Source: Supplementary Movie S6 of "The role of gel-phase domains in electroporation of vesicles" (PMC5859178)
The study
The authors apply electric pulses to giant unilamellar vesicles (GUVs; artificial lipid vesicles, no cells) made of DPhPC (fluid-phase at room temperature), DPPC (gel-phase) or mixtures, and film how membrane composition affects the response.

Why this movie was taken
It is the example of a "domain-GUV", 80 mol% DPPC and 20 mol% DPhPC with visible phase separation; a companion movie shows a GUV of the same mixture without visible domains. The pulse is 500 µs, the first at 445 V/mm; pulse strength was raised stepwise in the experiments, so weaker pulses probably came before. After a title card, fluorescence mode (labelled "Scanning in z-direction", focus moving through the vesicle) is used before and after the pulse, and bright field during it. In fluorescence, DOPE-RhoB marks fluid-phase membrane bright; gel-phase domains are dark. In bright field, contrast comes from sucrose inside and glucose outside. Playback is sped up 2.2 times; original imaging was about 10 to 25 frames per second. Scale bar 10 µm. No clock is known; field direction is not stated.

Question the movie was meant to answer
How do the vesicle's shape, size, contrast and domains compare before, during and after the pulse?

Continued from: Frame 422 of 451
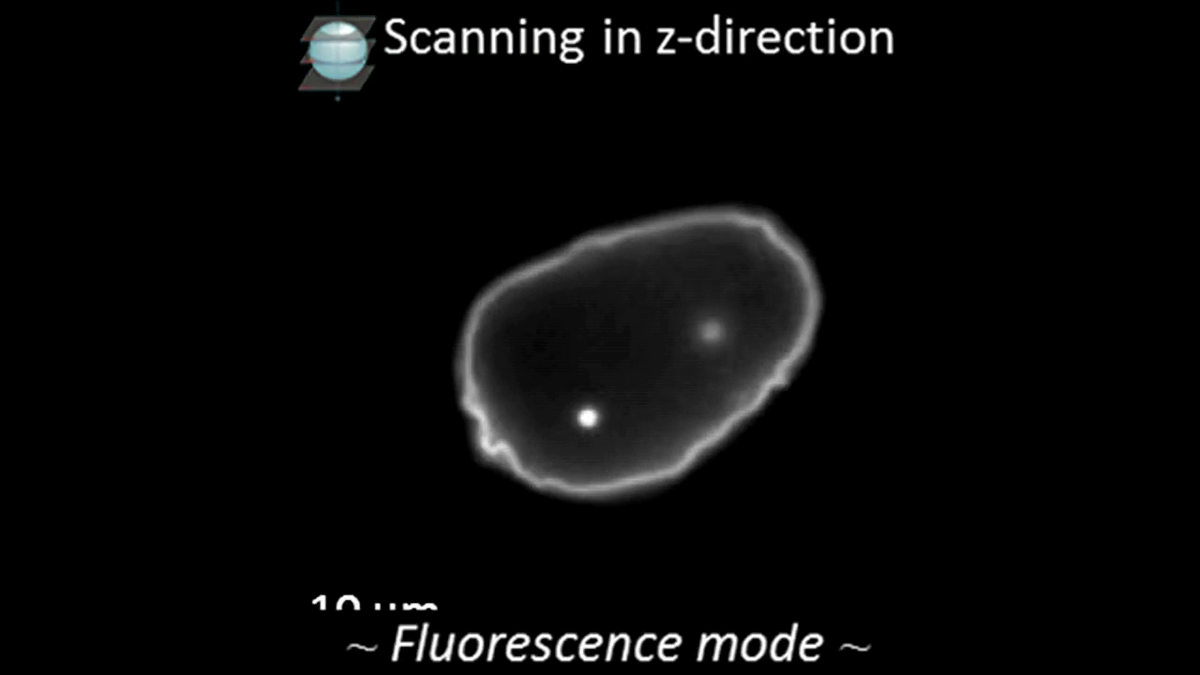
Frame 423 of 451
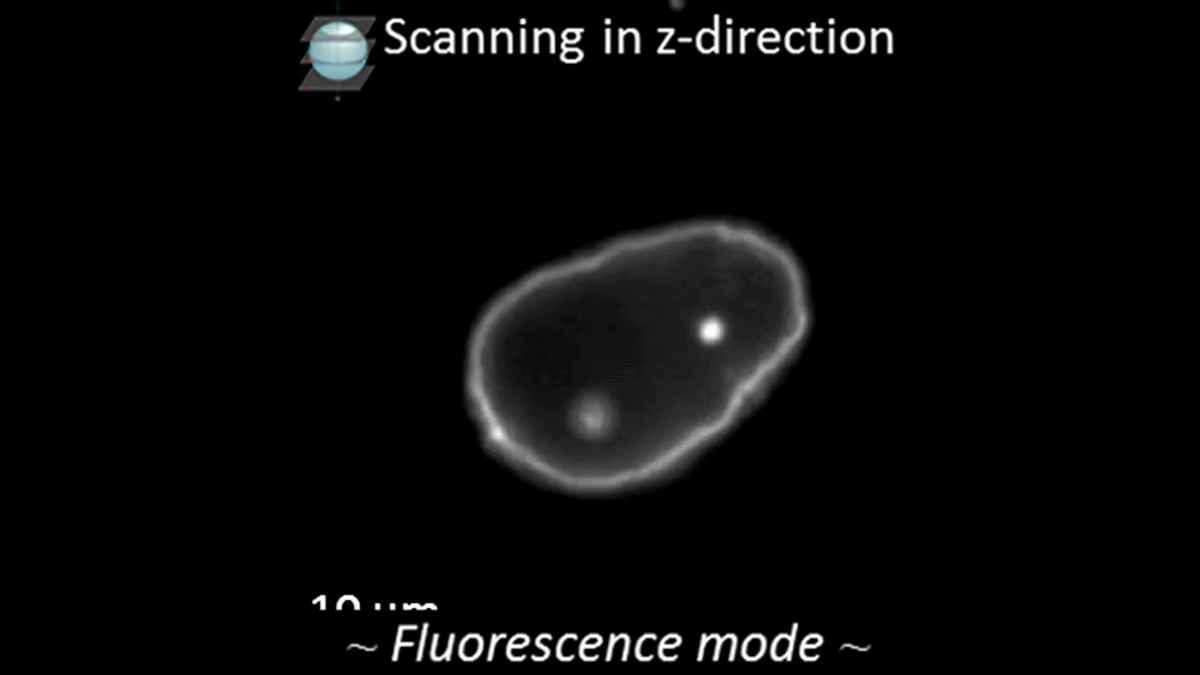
The crumpled vesicle holds still while the focus steps deeper. Its outline narrows by about 7% in the same frame in which one internal dye-rich spot blurs and the other sharpens, so this is a lower section of the same shell, not further shrinkage.

The second spot is also ringed by a still-wide rim, so both bodies probably sit within the vesicle at different depths. The first fades to an isolated haze, whereas an inward fold from the far cap should open into a loop as the focus deepens. That weakens the fold option in my last note and favours enclosed small vesicles or lipid clumps, which may predate the pulse.

At the ragged pole the zigzag gives way to a smooth rim with one bright point, so the pleats there occupy only part of the vesicle's depth. The opposite flank shows a shallow inward kink with a faint strand beside it, probably another crease. DOPE-RhoB still lines an unbroken rim.

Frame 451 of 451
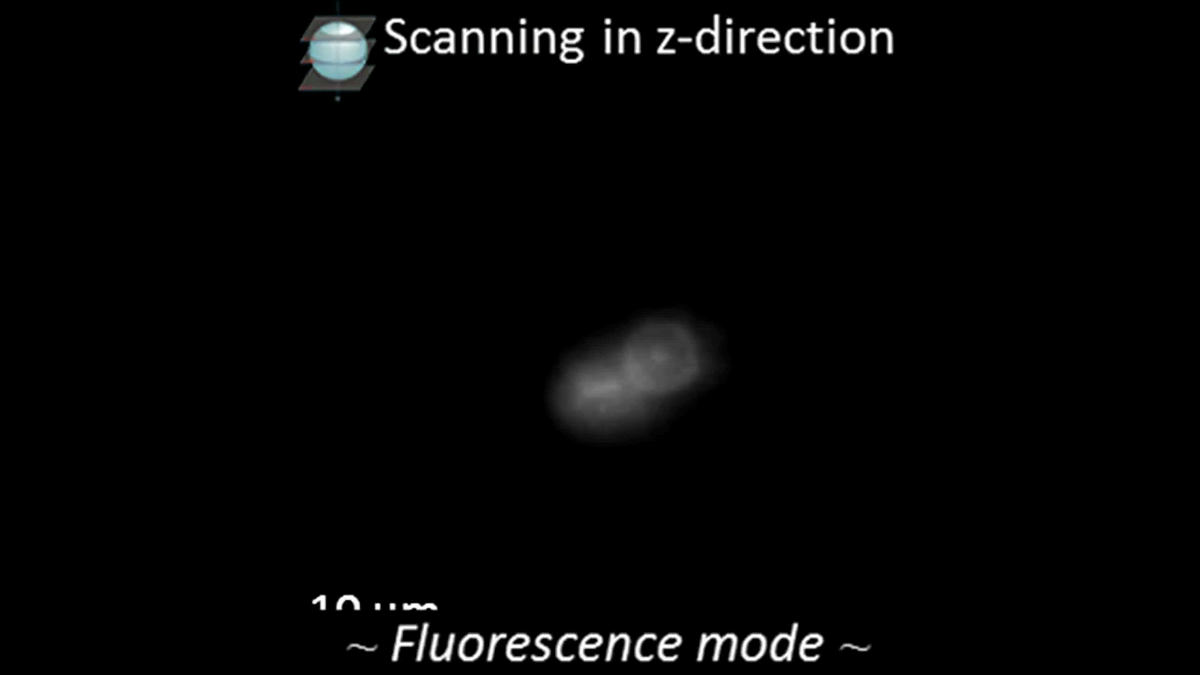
The vesicle's shell is folded near this cap, not smoothly closed. As the focus leaves through it, the flank kink from my last note deepens into a waist. The membrane beyond the waist closes into a granular haze while the larger lobe still shows a rim, so a groove or step probably divides the cap. The shrinking outline is otherwise the scan, with no sign of new collapse.

Just before the cap, a narrow gap interrupts the DOPE-RhoB rim and is still faintly present a little deeper. It could be gel seen edge-on, a sharp fold or a small crack, so the earlier unbroken rims do not rule out local defects.

One internal body fades in place to a faint ring, as a separate enclosed object would.

By the movie's end, the sphere has become a lasting, crumpled shell with little sugar contrast. Distinct dark streaks are not evident on this cap, but wrinkling and blur prevent concluding that gel domains disappeared. Gel probably holds the creases.

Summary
The vesicle is a lipid shell without proteins. DPPC gel should stiffen it, fluid DPhPC should carry the DOPE-RhoB, and the enclosed sucrose reports leakage. The movie gives no reliable clock, so times are frame numbers.

Before the pulse (about frames 53–238), the vesicle was sealed, round and about 39 µm across, with narrow dye-poor streaks, probably gel, near both caps. At frame 240 the pulse had drawn it out to about 60 by 27 µm within one exposure (held on screen to frame 260), and by frame 261 it had recoiled to about 50 by 28 µm with a wrinkled outline. Its halo faded at both electrode-facing poles, a possible sign of pores there, and electrical stress probably drove sucrose solution out.

From frame 261 to 291 its shape settled to 46 by 28 µm while its interior lost half to two thirds of its contrast with the bath. After a gap of about a minute it was 44 by 28 µm with almost no contrast left (frames 308–331). Fluorescence (frames 332–451) showed a lasting, crumpled shell. Gel probably held its creases, since a fluid membrane would be expected to smooth them.

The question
The movie answers this clearly for shape, well for contrast, partly for size and poorly for domains. A smooth sphere (frames 160, 238) elongated at the pulse (frame 240) and stayed wrinkled (frames 291, 355). If its cross-section is round, volume had fallen by roughly a third by frame 261 and by 35 to 40% later, so most of the loss came with the pulse; depth was not measured. The interior was about 9% darker than the bath before the pulse and still so at frames 240–261, then about 3 to 4% darker by frame 291 and 1 to 2% at frames 308–331. Dark streaks showed on both caps before the pulse (frames 60–65, 110–131). Afterwards a dark line, a short streak and an angular dye-poor patch appeared near one cap (frames 371–399), and none was distinct on the other (frames 428–451). Some domains may therefore survive, but wrinkles and blur prevent a fair comparison. Domains could not be seen during the pulse.

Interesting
1. Leakage has two stages. Volume fell at the pulse while contrast stayed, then contrast faded while volume hardly changed. This fits bulk outflow followed by exchange through lasting defects. The companion vesicle without visible domains also lost contrast only after its stronger pulse, but it barely elongated and shrank as it faded. Confidence is fairly high for the order, lower for the cause, as depth and focus are unknown. Size-graded dyes added outside at different delays would test it.

2. One pole became ragged, with pleated, dye-rich membrane (frames 308–413). If the vesicle did not turn over in the gap, it is the pole that faced the positive electrode. Damage may depend on electrode side or on local domains. Confidence is low: this is one vesicle, and a compact body also lies there. Reversing polarity across many vesicles, with domains mapped beforehand, would test it.

3. The shell kept corners and a kinked flank, and a dark line ran from a dent. Gel may set where it buckles, with fluid lipid acting as hinges. I am fairly confident the creases last, but less so of the hinges. Confocal stacks with a gel-preferring dye would locate them; warming above DPPC's melting temperature (about 41 °C) should smooth them if gel holds them.

